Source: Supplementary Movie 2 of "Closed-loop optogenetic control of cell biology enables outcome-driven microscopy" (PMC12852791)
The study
The authors couple live image analysis to patterned blue light. The microscope segments a cell, compares its position with a user-defined path, and updates the region lit by a digital mirror device.

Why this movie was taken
It tests stepwise changes in light level. One HT1080 cell (human migratory line) stably expresses TIAM-tagRFP-SSPB and membrane-anchored mVenus-iLID-CAAX; blue light recruits TIAM1, a RAC1 activator, to the plasma membrane. Cells sit on fibronectin, with thymidine to block division. Left: cell fluorescence, inverted grey (which of the two fluorophores is shown is not stated), with desired circular path (grey), segmentation outline (purple), lit region (blue), centroid positions as dots coloured by time, and relative angle. Right: relative angle, distance to path (µm) and projected speed (µm/h) against time; shaded bands give irradiance (1.49, 0.79, then 1.79 µW/cm²), dashed vertical lines the switches. Images every 60 s, 40× objective; clock 00:00 to 17:59 h. Scale bar 10 µm.

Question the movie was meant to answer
How do the cell's position relative to the path and its speed behave under different light levels?

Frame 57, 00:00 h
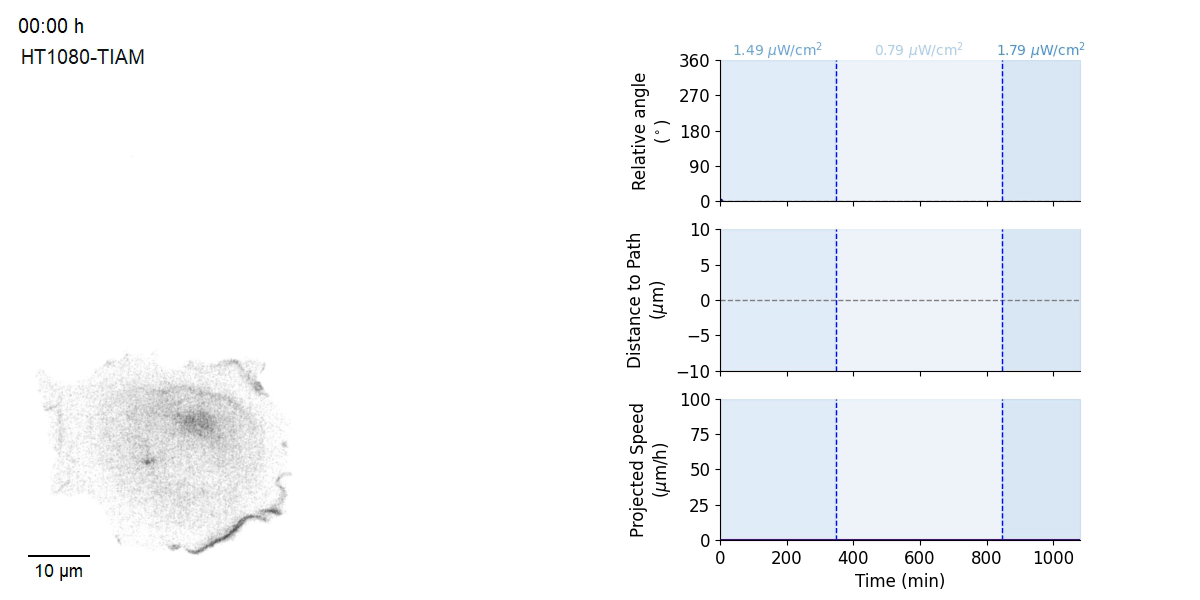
This HT1080 fibrosarcoma cell crawls by pushing out actin-rich lamellipodia, adhering to fibronectin and pulling its rear along. RAC1 normally drives that protrusion: once loaded with GTP, it activates the WAVE complex and Arp2/3, which build branched actin against the membrane. Here, blue light opens iLID on the CAAX-anchored membrane protein, SSPB binds it, and TIAM1 arrives to activate RAC1 locally. Because iLID reverts in the dark within about a minute in other work, the software must keep re-lighting the chosen edge, making the light an external polarity cue. The experiment asks how irradiance, and so presumably RAC1 input, sets the cell's speed and its hold on the circular path.

For now the cell is well spread, roughly 40 µm across, and without a single clear front. Thin lamella surrounds a thicker centre, and ruffles mark several separate stretches of its edge, the strongest along one flank, so protrusive activity seems divided among competing sites. Dark ruffles could reflect folded membrane as much as recruited TIAM1, since the fluorophore is unspecified. The dense central patch is probably a perinuclear membrane compartment. No lit region, path or trace is drawn yet, so this shape serves as the starting state before visible steering.

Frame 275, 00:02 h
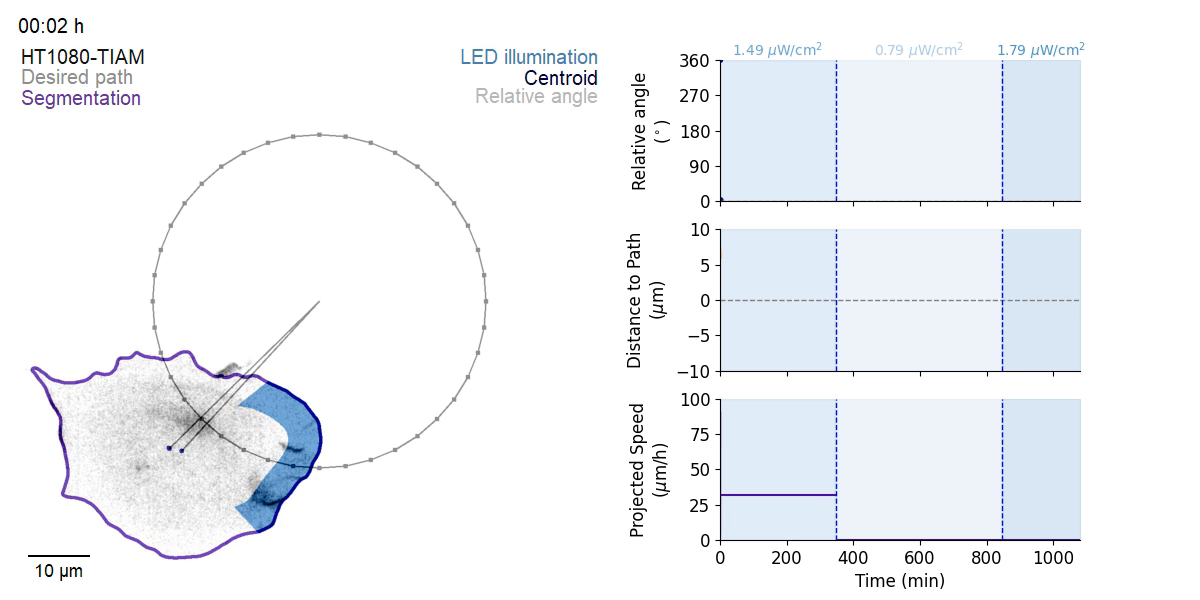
The cell quickly extends a broad front where the light tells it to. The chosen sector faces along the path, and within about two minutes its edge advances roughly 5 µm, turning from an angular margin into a smooth, convex lamellipodium. That speed fits local TIAM1 recruitment and RAC1-driven Arp2/3 actin assembly, although part of this edge was already ruffling, so one step cannot prove that light caused it. Dark folds now lie behind the new margin, probably ruffles left behind or carried rearward, but no dense signal has yet gathered along the lit edge as a whole. The ruffle on the corner beside the lit sector persists as a dense fold just beyond the outline, so that corner has not clearly pulled in.

The cell body has not followed: the perinuclear patch stays put and the far-side tail remains attached. The roughly 2 µm centroid shift, and the projected speed just above 30 µm/h, therefore mostly report shape change. The centroid still lies several micrometres outside the path. A lit sector was already assigned at 00:00, so light may have begun acting on that starting shape.

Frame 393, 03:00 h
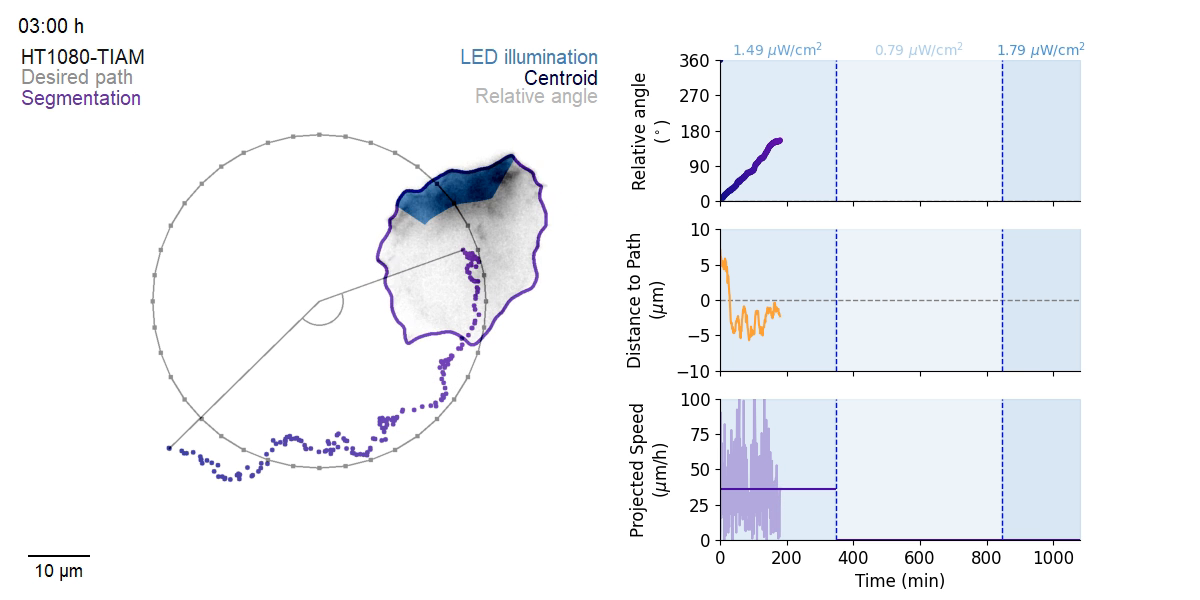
The cell now migrates as a polarised whole, having first drawn itself into that state. In the first half hour its far margin withdraws by more than 20 µm and its spread area falls from roughly 1,070 to 570 µm², while dense signal gathers along the lit edge by about 00:18. Rear withdrawal, probably myosin-driven, thus turns a cell with several ruffling edges into one with a single front.

Over three hours it turns through about 155° of the path, and each newly lit edge becomes a dense, protruding front while the older one fades. This repeated following strengthens the case for light-directed RAC1 activity. The dense signal spills past the lit sector, which fits TIAM recruitment but also folded, thicker membrane.

Advance is stop-and-go: centroids bunch and then run. The narrow trailing tail at 02:00 is gone by 02:30 as the cell rounds up and moves quickly, so rear release may set the pace. Progress then slows toward 03:00.

Distance to the path falls from +5 µm to between 0 and about −6 µm, so the cell cuts slightly inside the curve, probably because its body lags a turning front. Net progress is about 25 µm/h, below the plotted 36 µm/h mean, which probably includes shape fluctuations. Irradiance has not yet changed.

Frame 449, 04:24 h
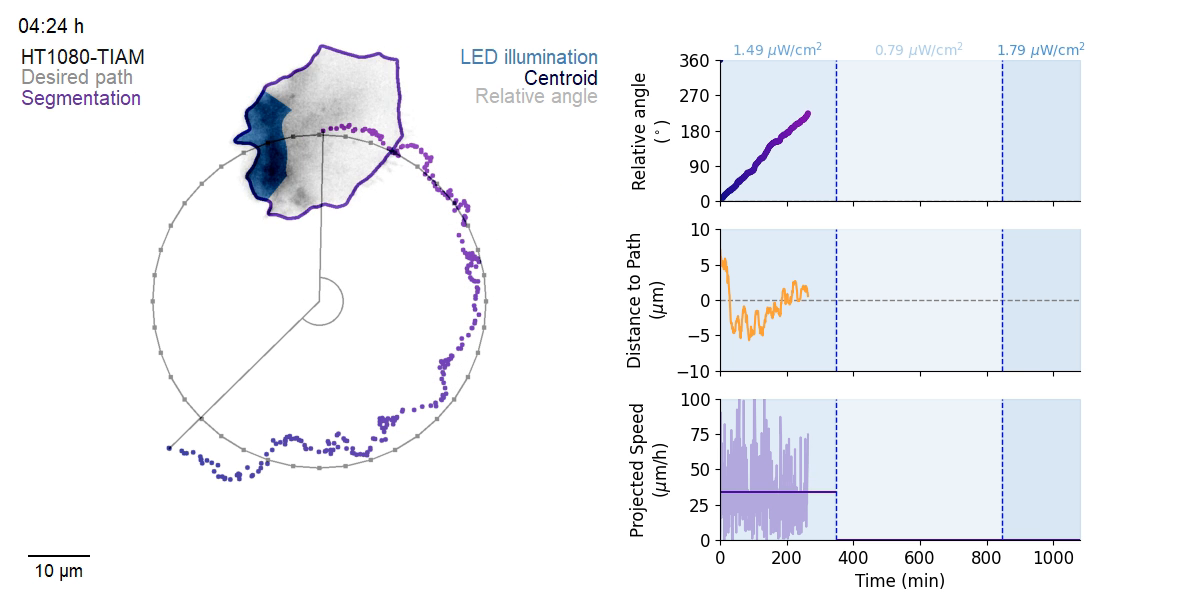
The cell keeps polarity and turns another 70° or so without losing its front. The lit edge stays broad and protrusive as it rotates, so light-recruited TIAM1 is probably renewing RAC1 activity there while older flanks lose their drive. Net progress is still about 24 µm/h, close to the first three hours, so its pace at this irradiance is sustained.

The rear again moves in steps. A jagged tail persists at 04:12, then is drawn in by roughly 12 µm by 04:24, while the centroid runs forward about 8 µm. That supports adhesion release limiting the pace, though losing a tail itself shifts the centroid. Thin fibres left outside the receding margin are probably retraction fibres still attached to fibronectin. The front, smooth at 04:12, is now notched with pointed lobes, suggesting uneven protrusion within one lit zone.

The cell now tracks between 0 and +3 µm of the path, so the body lag I proposed cannot alone explain its earlier inward drift.

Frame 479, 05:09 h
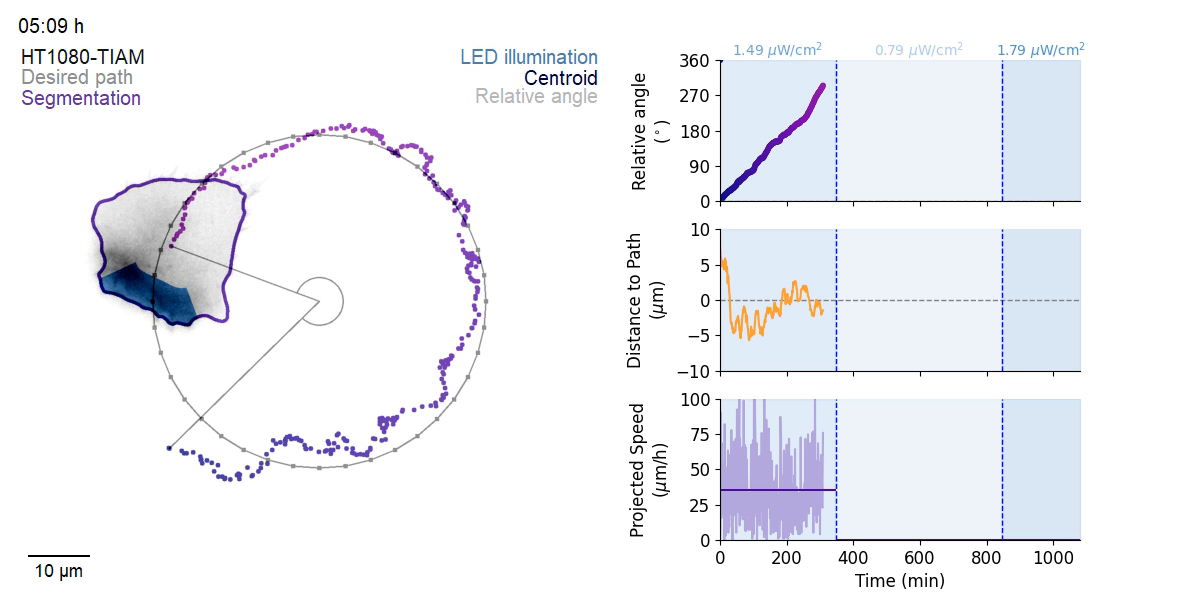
The cell now makes a nearly continuous run, covering about 70° of the path (roughly 34 µm) in 45 minutes, or about 45 µm/h. That is nearly double its earlier net pace under unchanged irradiance, so my statement that 24 µm/h was this light level's sustained pace needs correcting: light input alone does not fix the speed.

Its centroids are evenly spaced rather than bunched, and no long tail builds up. The rear tapers by 04:47, then shortens and broadens by 04:54, leaving only fine, probable retraction fibres. Better-matched rear release and front protrusion could explain the run, and it fits adhesion limiting the slower phases.

The front turns as lit sectors replace one another, but its dense signal extends onto neighbouring unlit flanks, including a stretch at 04:38 that is lit by 04:47. Spreading TIAM1 recruitment, scattered light or the cell's own ruffling could explain this. The cell stays within about 3 µm of the path, so faster movement has not cost it guidance.

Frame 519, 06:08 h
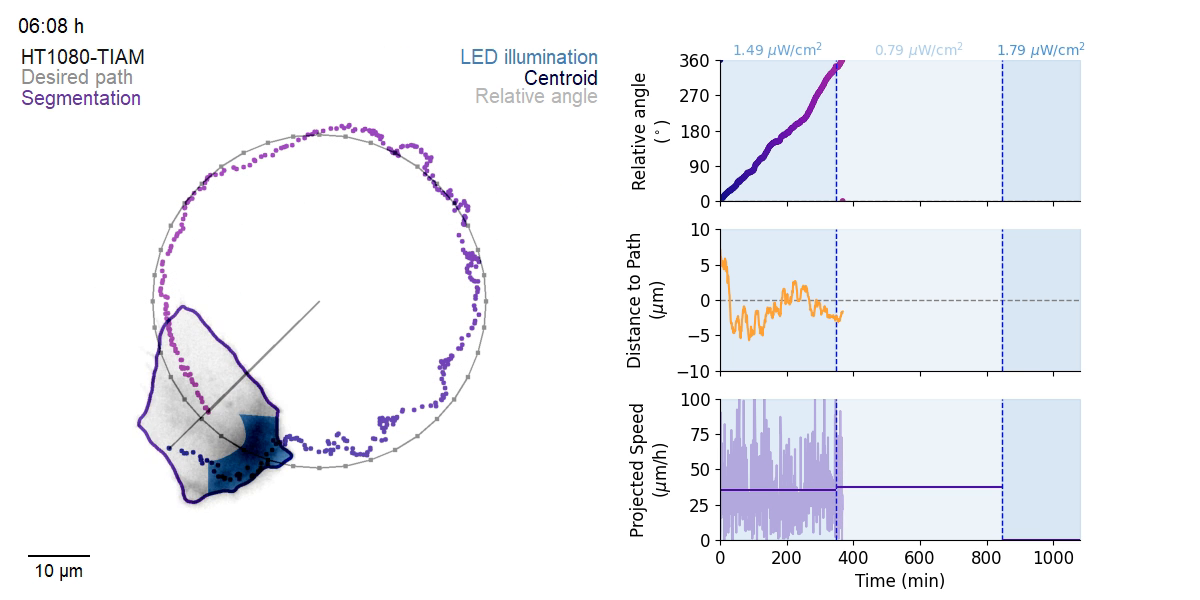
The cell closes its first lap and stays polarised for at least the first 18 minutes after irradiance nearly halves, at about 05:50. Its earlier fast run had already eased: it covers about 65° in 59 minutes, roughly 32 µm/h. iLID's rapid dark reversion makes leftover activation unlikely, so 0.79 µW/cm² probably still recruits enough TIAM1, although an established front could also partly sustain itself.

Before the switch, the cell briefly loses its clean shape. A side lobe toward the circle's centre at 05:30 is drawn in by 05:38, when the cell is rounder with a lobed front. By 05:48 dense signal concentrates in the lit edge, suggesting one front has won.

The cell stretches across the switch rather than clearly because of it. At 05:54 a pale tail ends about 6 µm behind the rear outlined at 05:48, near where the rear lay at 05:38. So the rear had probably been held since then and its thin end was missed in between, though brief re-spreading is possible; part of the slowing plotted at the switch comes from that outline. The tail then shortens by about 9 µm between 05:59 and 06:08 as the centroid speeds up again. Similar tails formed under brighter light, so this need not be a dose effect. Distance to the path remains within about 3 µm, and the angle's drop to zero is the lap reset.

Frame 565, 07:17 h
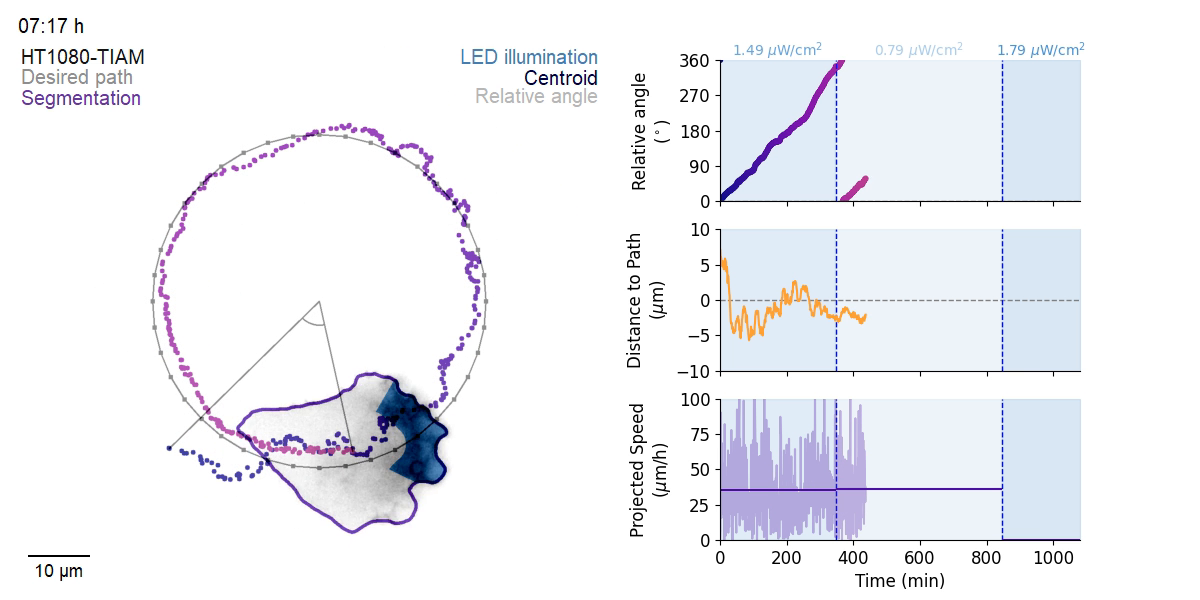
The cell is still steered at about half the earlier irradiance, now almost an hour and a half after the switch. Its front turns with the lit sector while the body covers another 57° or so of the path, staying roughly 1 to 3 µm inside it. A self-sustaining front alone would tend to go straight, so this turning supports continued TIAM1 recruitment and RAC1 activation. Net progress is about 23 µm/h, close to the first hours at 1.49 µW/cm², suggesting that light is not what limits speed here.

From 06:42 to 07:06 the cell broadens into a fan, with dense signal building at its unlit inner corner and then pushing out as a lobe. By 07:17 a compact, lobed front dominates the lit side, so the light probably reabsorbed this competing site.

The centroid nearly stalls by 07:06, then jumps about 7 µm as the tail shortens by roughly 11 µm. Rear release fits, although uneven outlining of the faint tail exaggerates these steps.

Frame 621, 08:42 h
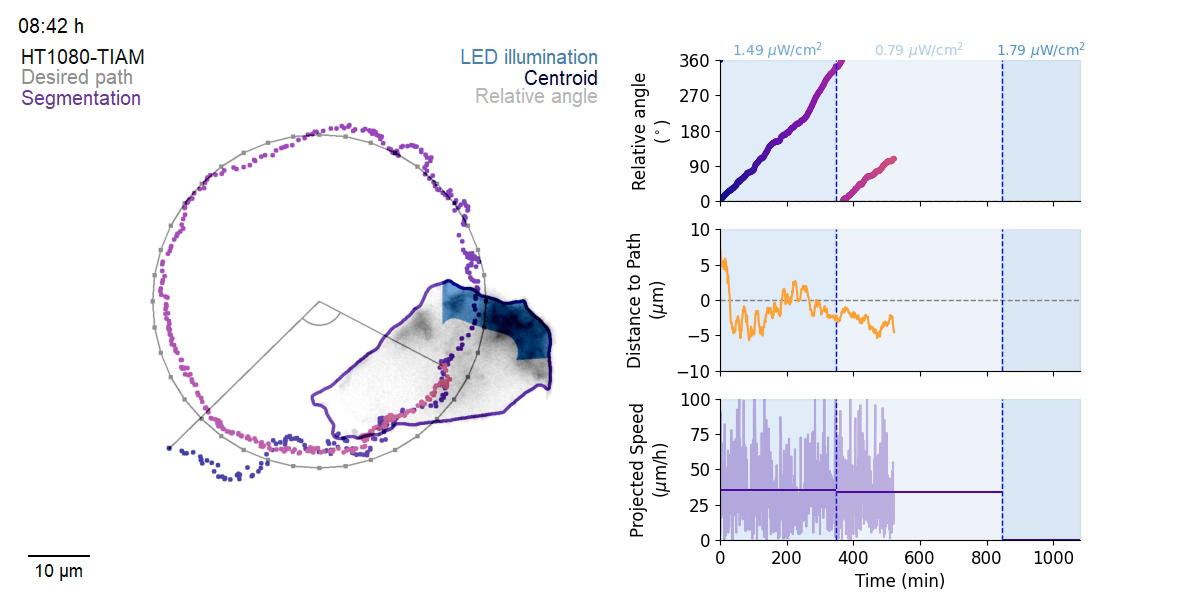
The cell still follows the light but more slowly, with its body trailing inside a front that reaches beyond the circle. It covers about 51° in 85 minutes, roughly 17 µm/h along the path against 23 µm/h before, and the plotted mean dips only slightly, to about 34 µm/h. My suggestion that light was not limiting speed was therefore too firm: weaker TIAM1 recruitment could contribute, though so could adhesion, since pace varied as much at constant irradiance.

Until about 08:00 the front advances while the rear lags, so the cell stretches to roughly 47 µm, its spread area grows by about two fifths, and it drifts to nearly 5 µm inside the path. The dense, protruding margin spreads past the lit sector onto its outer corner, suggesting that this flank competes for the front. From 08:00 to 08:12 the light turns along the path; dense signal gathers there and the outer flank fades, leaving folds, while the centroid gains about 14° as part of the tail is drawn in, again consistent with rear release. The cell then slows once more, gaining only about 10° in the last 24 minutes with its tail still attached. The remaining inward offset probably reflects that tail.

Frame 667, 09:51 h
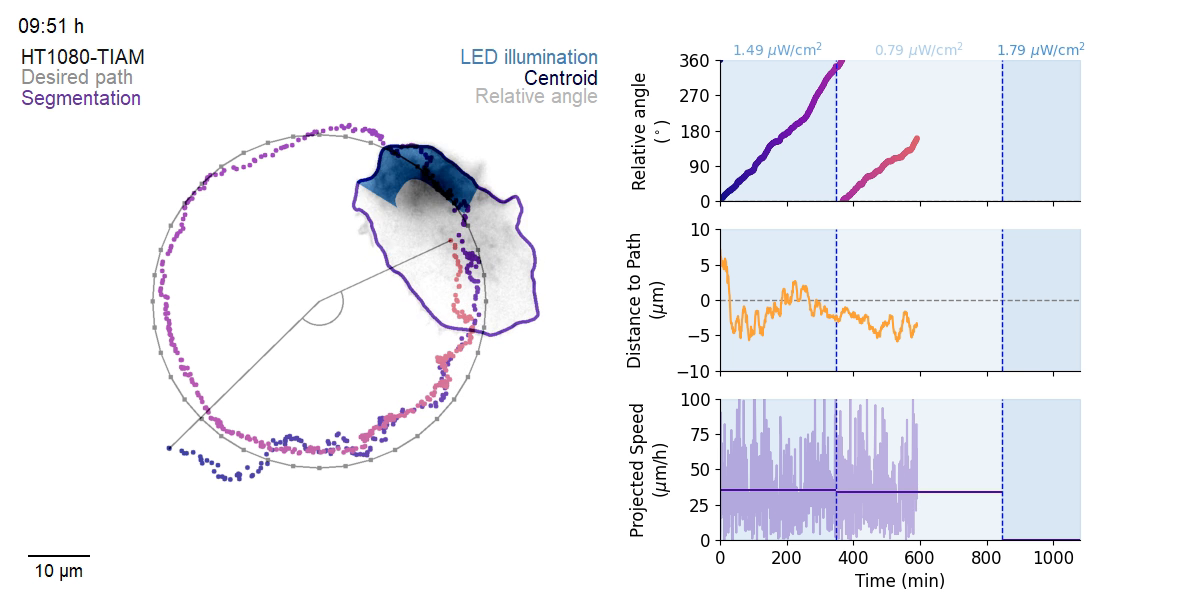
The cell first stalls against its own rear, then breaks free, still at 0.79 µW/cm². Until about 09:05 newly lit edge protrudes, but the tail stays attached and thins, so the centroid gains only a few degrees and sits nearly 6 µm inside the path. By 09:17 the tail is gone, the cell is compact, and its offset shrinks to 1 or 2 µm. Rear release fits, though a rear corner outlined again at 09:29 suggests the segmentation had missed some faint tail.

The front then splits into two lobes within the lit sector, clearest at 09:39, probably from uneven actin assembly. By 09:51 one dense front has formed, while the rear has drawn in about 10 µm against roughly 4 µm of frontal advance.

Net progress is about 21 µm/h, but the last 22 minutes reach nearly 40. Such a run under dim light weakens my suggestion that reduced TIAM1 recruitment caused the earlier slowing and favours adhesion release.

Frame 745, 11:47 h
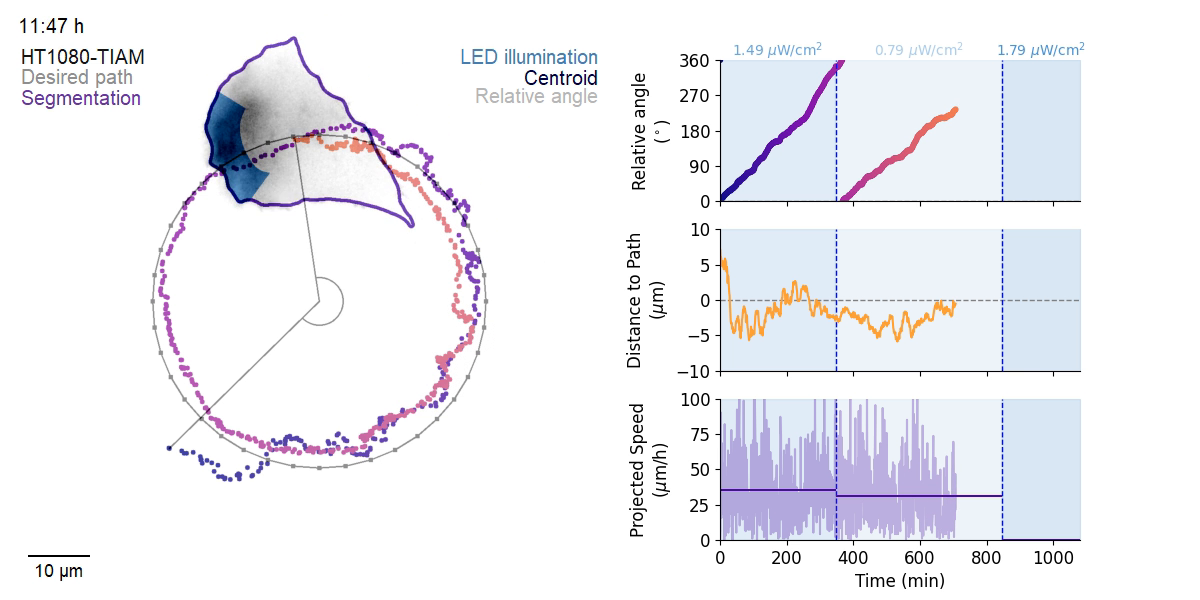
The cell repeats its stretch-and-release cycle under 0.79 µW/cm², and the fast run fades. Compact until 10:47, it covers about 47° at roughly 24 µm/h, with its dense front turning as new sectors are lit. It then nearly stalls: the centroid gains only about 13° in 43 minutes, although the front still creeps forward roughly 4 µm every 20 minutes, while a long tail stays held. By 11:47 that tail has shortened by about 11 µm and the centroid has gained another 14° in 17 minutes, again consistent with release of rear adhesions.

The slower front may reflect tension from the tail, weaker TIAM1 recruitment, or protrusion spread across a broader edge. Net progress is about 18 µm/h and the plotted mean slips to roughly 31 µm/h, so my case against a light effect at 09:51 rested on too brief a run.

The centroid returns almost to the path, but partly because a pale, unlit outer corner remains extended and offsets the inward tail; this need not mean tighter steering.

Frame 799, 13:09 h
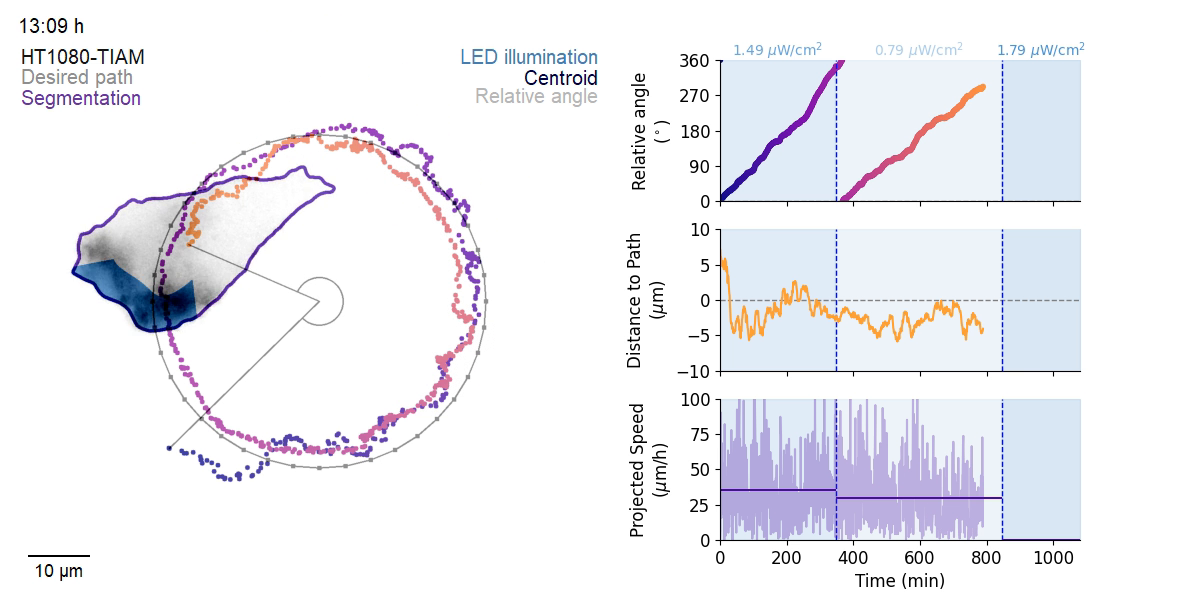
The cell keeps turning with the lit sector after more than seven hours at 0.79 µW/cm², but its rear again holds it back. It covers about 59° of the path, roughly 20 µm/h, and the plotted mean eases to near 30 µm/h.

At 12:00 a ruffling, unlit lobe pushes out on the cell's inner side. By 12:15 the tail has drawn in about 9 µm and the centroid has gained nearly 20°, consistent with rear release. The lobe and the rear shortening together probably carry the centroid about 5 µm inside the path, supporting my caution that the near-zero offset was not tighter steering.

The rear tip then barely moves for almost an hour, probably held by adhesions, while the front advances and the cell stretches. Light-recruited TIAM1 probably keeps RAC1 driving that front: dense signal follows the lit edge, and the unlit inner lobe and pale outer corner are absorbed, though an outer ruffle persists. By 13:09 the cell lies across the path, front outside and tail inside, so its 4 µm inward offset largely reflects the tail.

